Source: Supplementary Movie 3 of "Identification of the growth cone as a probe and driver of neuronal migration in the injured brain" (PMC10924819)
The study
The authors culture new neurons from the ventricular-subventricular zone of newborn mice and study the growth cone at the tip of the leading process, and how it relates to migration and the extracellular matrix.

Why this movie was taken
It tests the cytoskeleton at the tip using light-switchable drugs, turned on by 405 nm and off by 514 nm light. Neurons express Venus-CAAX (green, membrane) and DsRed (red, cell fill), in Matrigel containing chondroitin sulfate (CS), on dishes with stripes of the heparan sulfate proteoglycan Sdc2 (magenta; side bars mark them). The first part is labelled 5 µM Opto-Latrunculin (inhibits actin polymerization when on), a later part 2 µM Photostatin-1 (microtubule polymerization); whether other parts lie between is unsure. In each, the left neuron has two 514 nm regions (control); the right has a 405 nm region with a 514 nm region nearer the cell body. Super-resolution z-projections, about 30 s apart; clocks in minutes, separate for each panel. Scale bars 5 µm.

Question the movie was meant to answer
Does locally blocking actin or microtubule polymerization ahead of the tip affect its filopodia, the growth cone or movement of the cell body?

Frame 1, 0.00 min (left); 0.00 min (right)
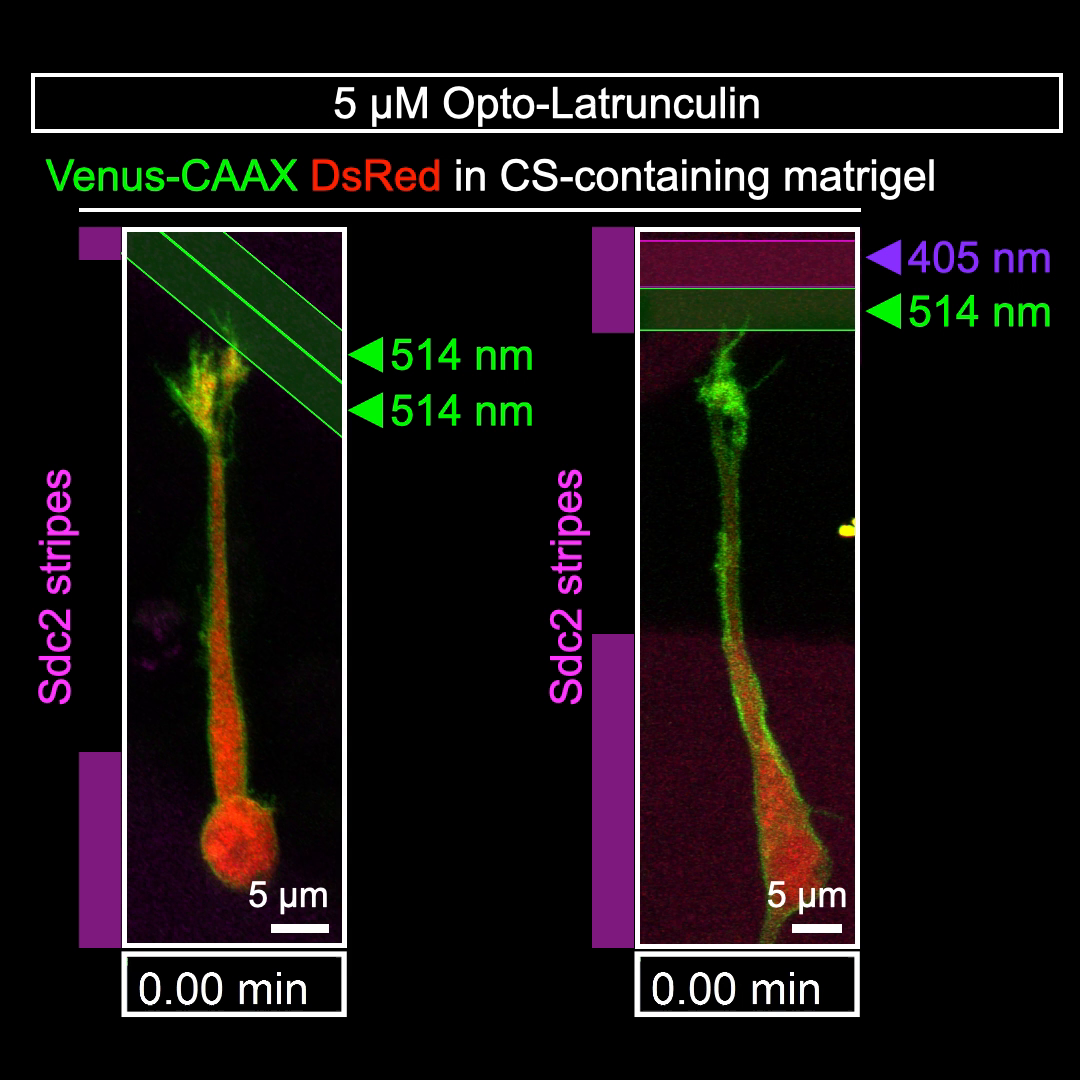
Each cell is a newborn neuron that migrates by pushing a leading process through the matrix and then drawing its cell body up behind. In migrating neurons generally, this is saltatory: the tip explores and grips, then actomyosin and microtubules move the nucleus forward. The growth cone senses the matrix with actin-based filopodia, and microtubules entering from the shaft support its advance. From axon work, chondroitin sulfate tends to stall growth cones while heparan sulfate proteoglycans promote extension, so Sdc2 stripes probably act as permissive ground within an inhibitory gel.

Both neurons are polarized and bridging a gap: their cell bodies lie on one stripe, while their growth cones have crossed Sdc2-poor matrix toward the next. Venus-CAAX outlines a splayed, filopodia-rich tip on the control neuron, with DsRed-filled cytoplasm reaching into it. The other neuron's growth cone is more compact, with a few long filopodia, the foremost just reaching the 514 nm zone at the stripe's edge. The control cell body is round behind a thick proximal process; the other tapers into its process and has a trailing extension.

The 405 nm zone still lies ahead of the tip, so filopodia entering it should lose actin assembly, while the 514 nm zone should confine the active drug. This single frame cannot show whether either cell is moving.

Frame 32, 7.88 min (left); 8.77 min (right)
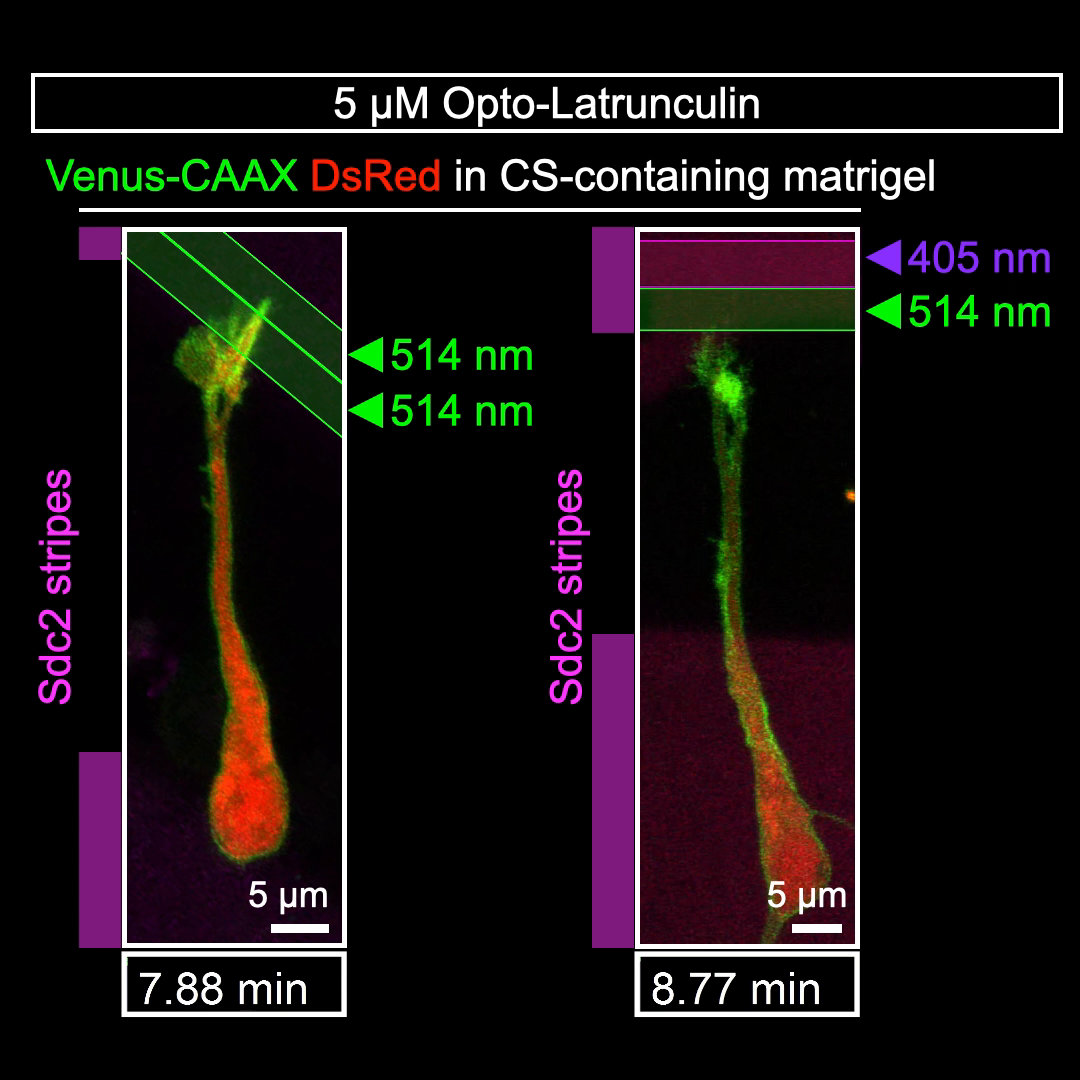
The control neuron has begun a migration step, while the neuron with activated Opto-Latrunculin ahead of it has not. The control's growth cone keeps probing: its filopodia enter the 514 nm zones, and by the end it has a broad fan plus a long bundle. Its round cell body stays put at first, although DsRed-filled cytoplasm swells in the process ahead of it, a dilation that in other migrating neurons often precedes nuclear movement. Only after 6.31 min does the cell body elongate into that process and its rear advance, by about 3 µm, probably driven by actomyosin and microtubules.

The other neuron's leading filopodium tests the way ahead and fails to hold ground. It reaches almost across the 514 nm zone at 0.88 min, to within about 1 µm of the 405 nm boundary, and again enters that zone's far half at about 5.3 to 6.1 min, but is never detectable beyond the boundary. The cone is blunt by 7.02 min, then regrows short filopodia by 8.77 min; its cell body barely moves. Active drug leaking past the boundary may be limiting actin assembly, but spontaneous retraction remains possible. A thin protrusion beside its cell body lengthens, suggesting that actin still assembles far from the tip.

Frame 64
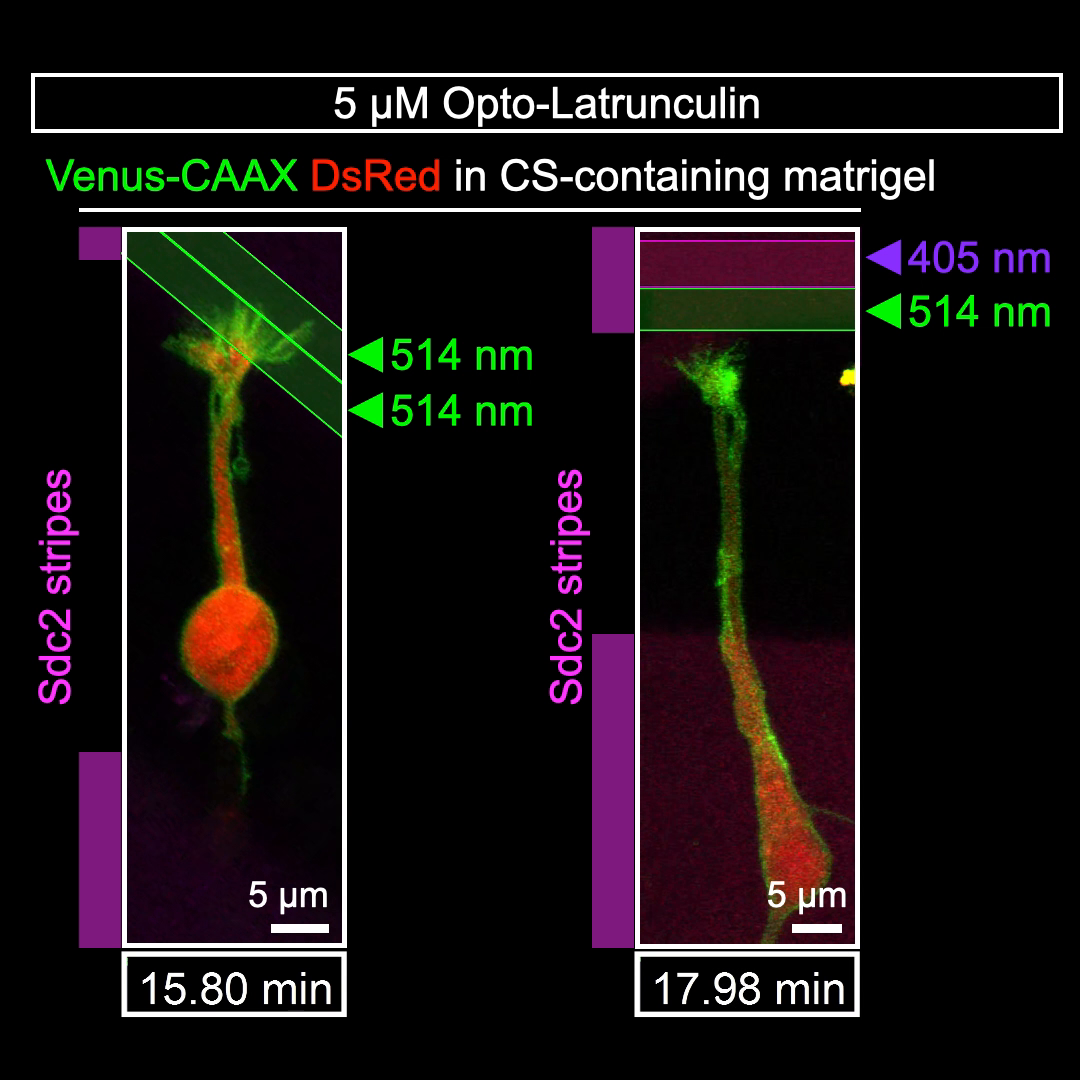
The control neuron completes its step: its cell body travels about 14 µm off the Sdc2 stripe into the CS-containing gap, while its growth cone stays nearly in place, so the leading process shortens. The soma first becomes hourglass-shaped, its front lobe filling as its rear lobe empties through 10.26 min. Its rear then advances, fastest between about 10 and 12 min, leaving a thin trailing process. This is probably rear actomyosin contraction, with microtubule-linked pulling, squeezing the nucleus and cytoplasm forward, though no marker shows the nucleus. The growth cone opens into a wide filopodial fan across the 514 nm zones, plausibly the anchor for traction.

The other neuron's soma remains stalled. Its filopodia still cycle: the longest enters the far half of the 514 nm zone at about 12.3 min and is still inside the zone at 13.18 min, never detectably reaching the 405 nm zone, then all are short by 14.93 min before a small fan regrows. Actin assembly is therefore not abolished, but none of these probes is stabilized into an advance. Failed stabilization ahead could explain the stall, but a resting phase could too.

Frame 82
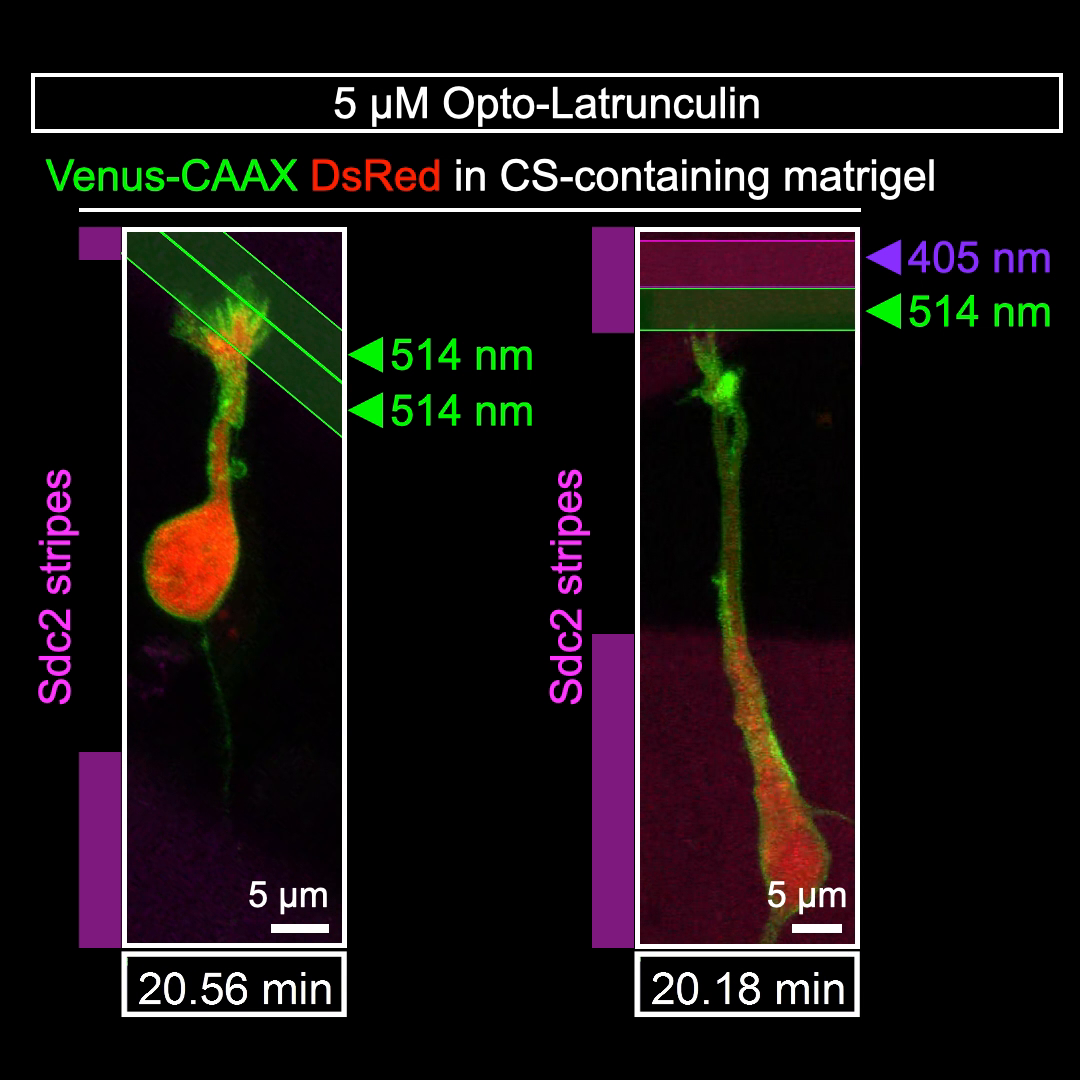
The control neuron pauses, then takes a second, shorter migration step, the stop-and-go rhythm of saltatory migration. Its cell body holds still until 17.39 min, advances about 4 µm by 18.98 min, gains roughly 2 µm more by 19.78 min and then slows. The growth cone keeps its filopodial fan in the 514 nm zones, so the leading process shortens again. That process bends, and the cell body swings off its axis as it arrives. A shaft under pure tension should straighten, so the slack suggests pushing from behind, probably rear actomyosin contraction, contributes alongside any pulling. Venus-CAAX-rich membrane gathers in the distal shaft, plausibly surplus from the shortening, and the rear draws out a thin tether.

The other neuron's recording ends at 20.18 min, and the image then holds still. Its filopodia re-extend just to the edge of the 514 nm zone, with its cell body still stalled. This strengthens the contrast with the control, but filopodial turnover continues, and one cell cannot exclude a long pause.

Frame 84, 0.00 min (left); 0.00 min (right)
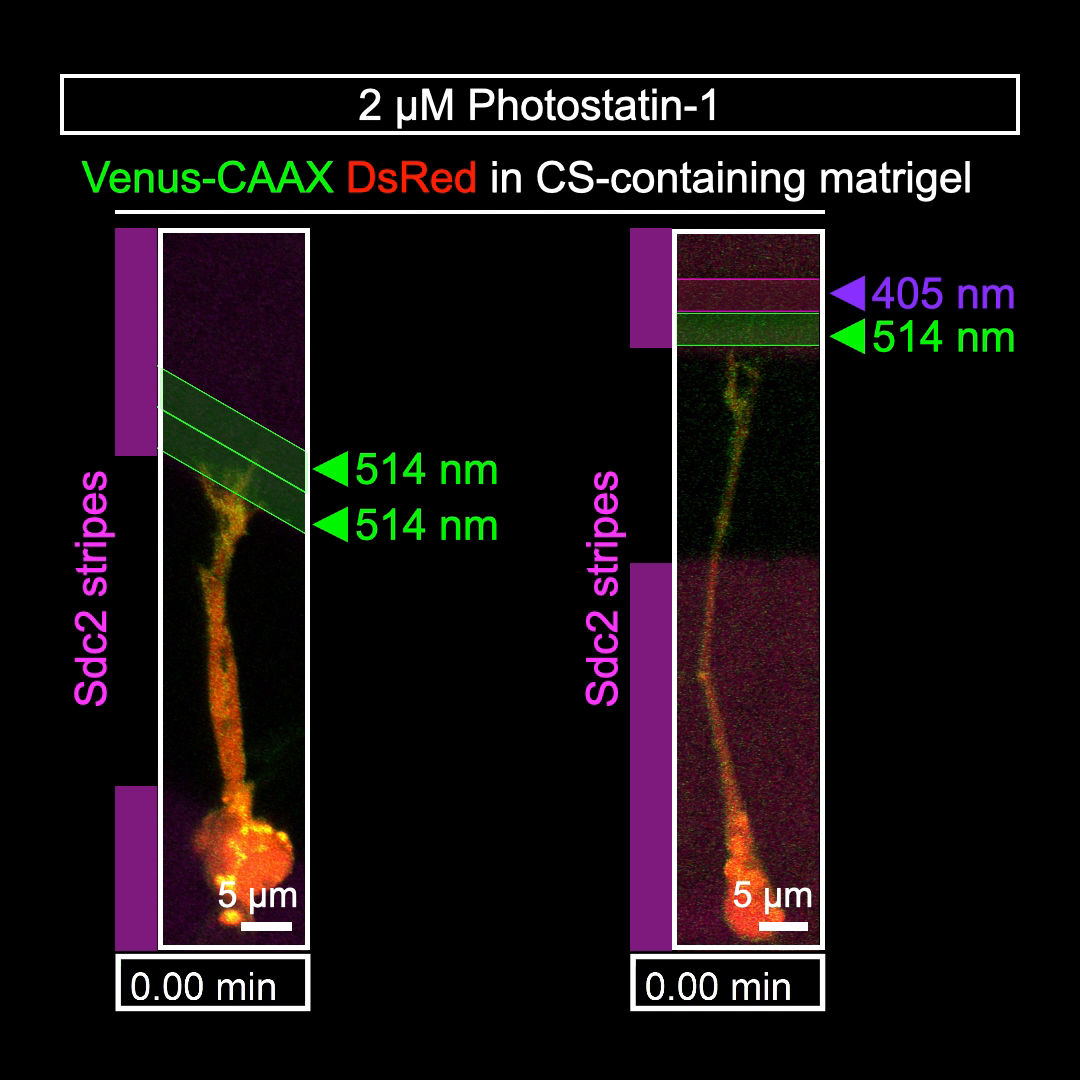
The experiment now turns to microtubules in two new neurons, so this is a fresh baseline rather than a change in the earlier cells. Photostatins are combretastatin-like molecules whose light-activated form binds tubulin and blocks its assembly. If microtubules must enter the tip for it to advance, activated drug should hinder growth-cone consolidation and perhaps cell-body movement, while actin-based filopodia could persist.

Both neurons again span the Sdc2-poor gap with their cell bodies on the rear stripe. The control's forked growth cone already extends filopodia into the first 514 nm zone, on a thick, DsRed-filled leading process about 30 µm long. Its soma is lobed, with Venus-CAAX-rich patches, possibly membrane folds or an overlapping cell. The other neuron has a thinner, kinked process of about 45 µm and a small, looped growth cone, its tip just short of the 514 nm zone and clear of the 405 nm zone. The cells therefore start unequal, which matters when comparing their later movement.

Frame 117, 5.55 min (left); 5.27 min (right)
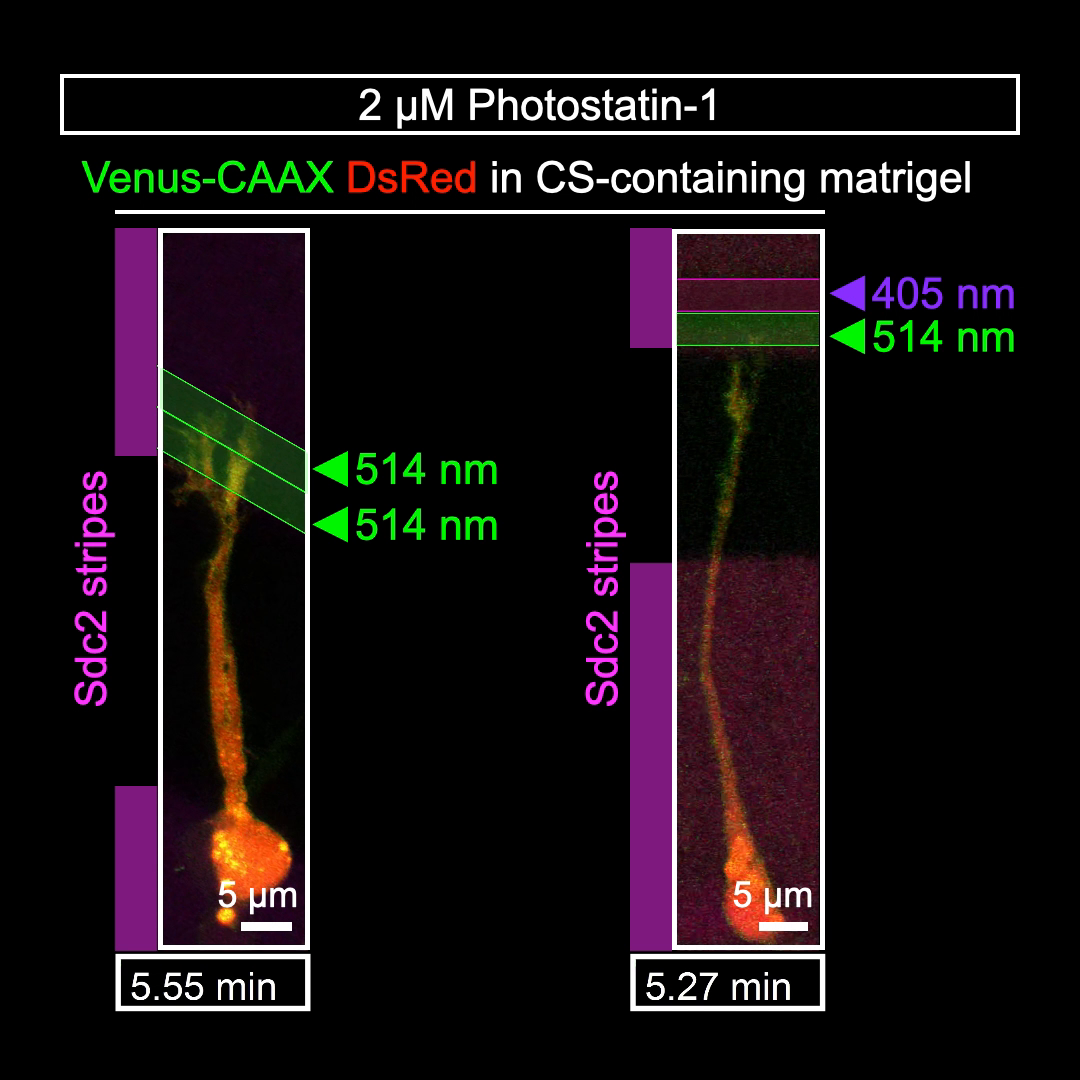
The control neuron is in the exploratory phase of its cycle, pushing its growth cone forward while the cell body waits. The cone keeps branching, with sideways filopodia by 1.67 min and a broad fan later. By 5.55 min its front has gained roughly 6 µm, passing through both 514 nm zones to the Sdc2 stripe. Actin assembly probably drives the protrusions, and DsRed-filled cytoplasm follows into the main branch. The shaft thins as the tip advances, suggesting stretch or redistribution of its contents. The soma loses its side lobe and rounds up without clear forward travel; a faint outline stays behind on the stripe, so an overlapping neighbour may have contributed to that lobe. The Venus-CAAX-rich patches shift but stay with the soma, so they more likely belong to this cell.

The other neuron's growth cone keeps two prongs around a gap rather than advancing as a whole. The fainter prong lengthens, and its fine tip enters the 514 nm zone by about 4.3 to 5.27 min. Its soma remains parked. Because no visible part of the cone has entered the 405 nm zone, and the control's soma is also resting, this stall cannot yet be attributed to microtubule inhibition.

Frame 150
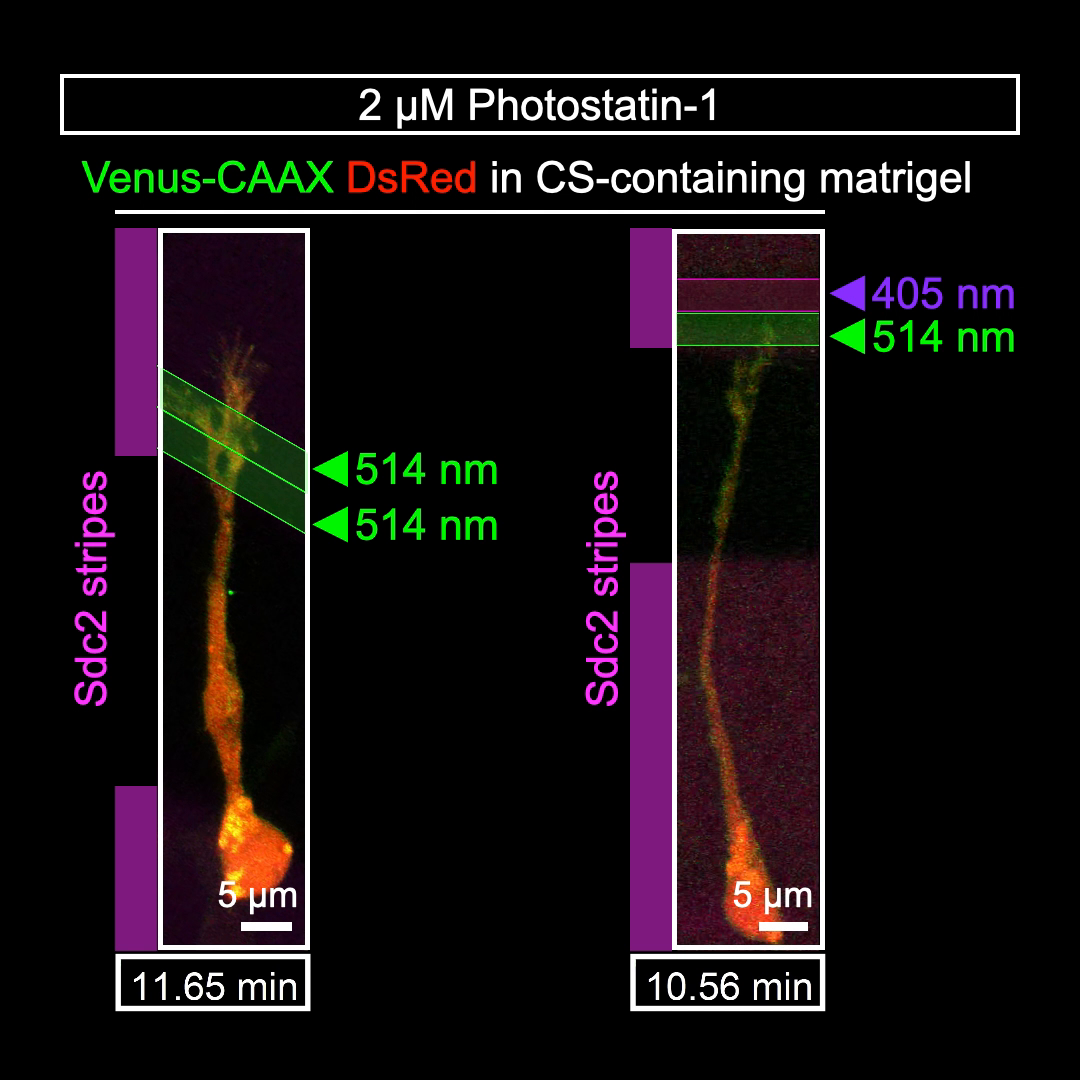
The control neuron consolidates its growth cone on the next Sdc2 stripe and seems to be preparing its cell body to follow. Filopodia at the cone's base are lost, and its two main branches join distally around a small gap by about 10 min, turning the broad fan into a narrower, DsRed-filled cone. One side branch stays behind in the 514 nm zones. The front gains about 6 µm and passes beyond both zones. Adhesion to Sdc2 probably stabilizes the forward protrusions.

Behind the cone, cytoplasm gathers into a discrete swelling about 12 µm ahead of the soma, and the process narrows on either side of it. Venus-CAAX-rich patches shift to the process base, and the small rear appendage is drawn in, yet the main soma does not travel. In other migrating neurons, the centrosome and Golgi enter such a swelling before the nucleus moves (PMC7838331); the patches may be endomembrane rather than the surface folds I suggested, though no organelle marker tests this.

The other neuron is also rebuilding its tip: the fainter of its two prongs thickens and pushes deeper into the 514 nm zone, but its soma remains stalled without a comparable swelling. Protrusion therefore persists while the tip is still in the drug-off zone.

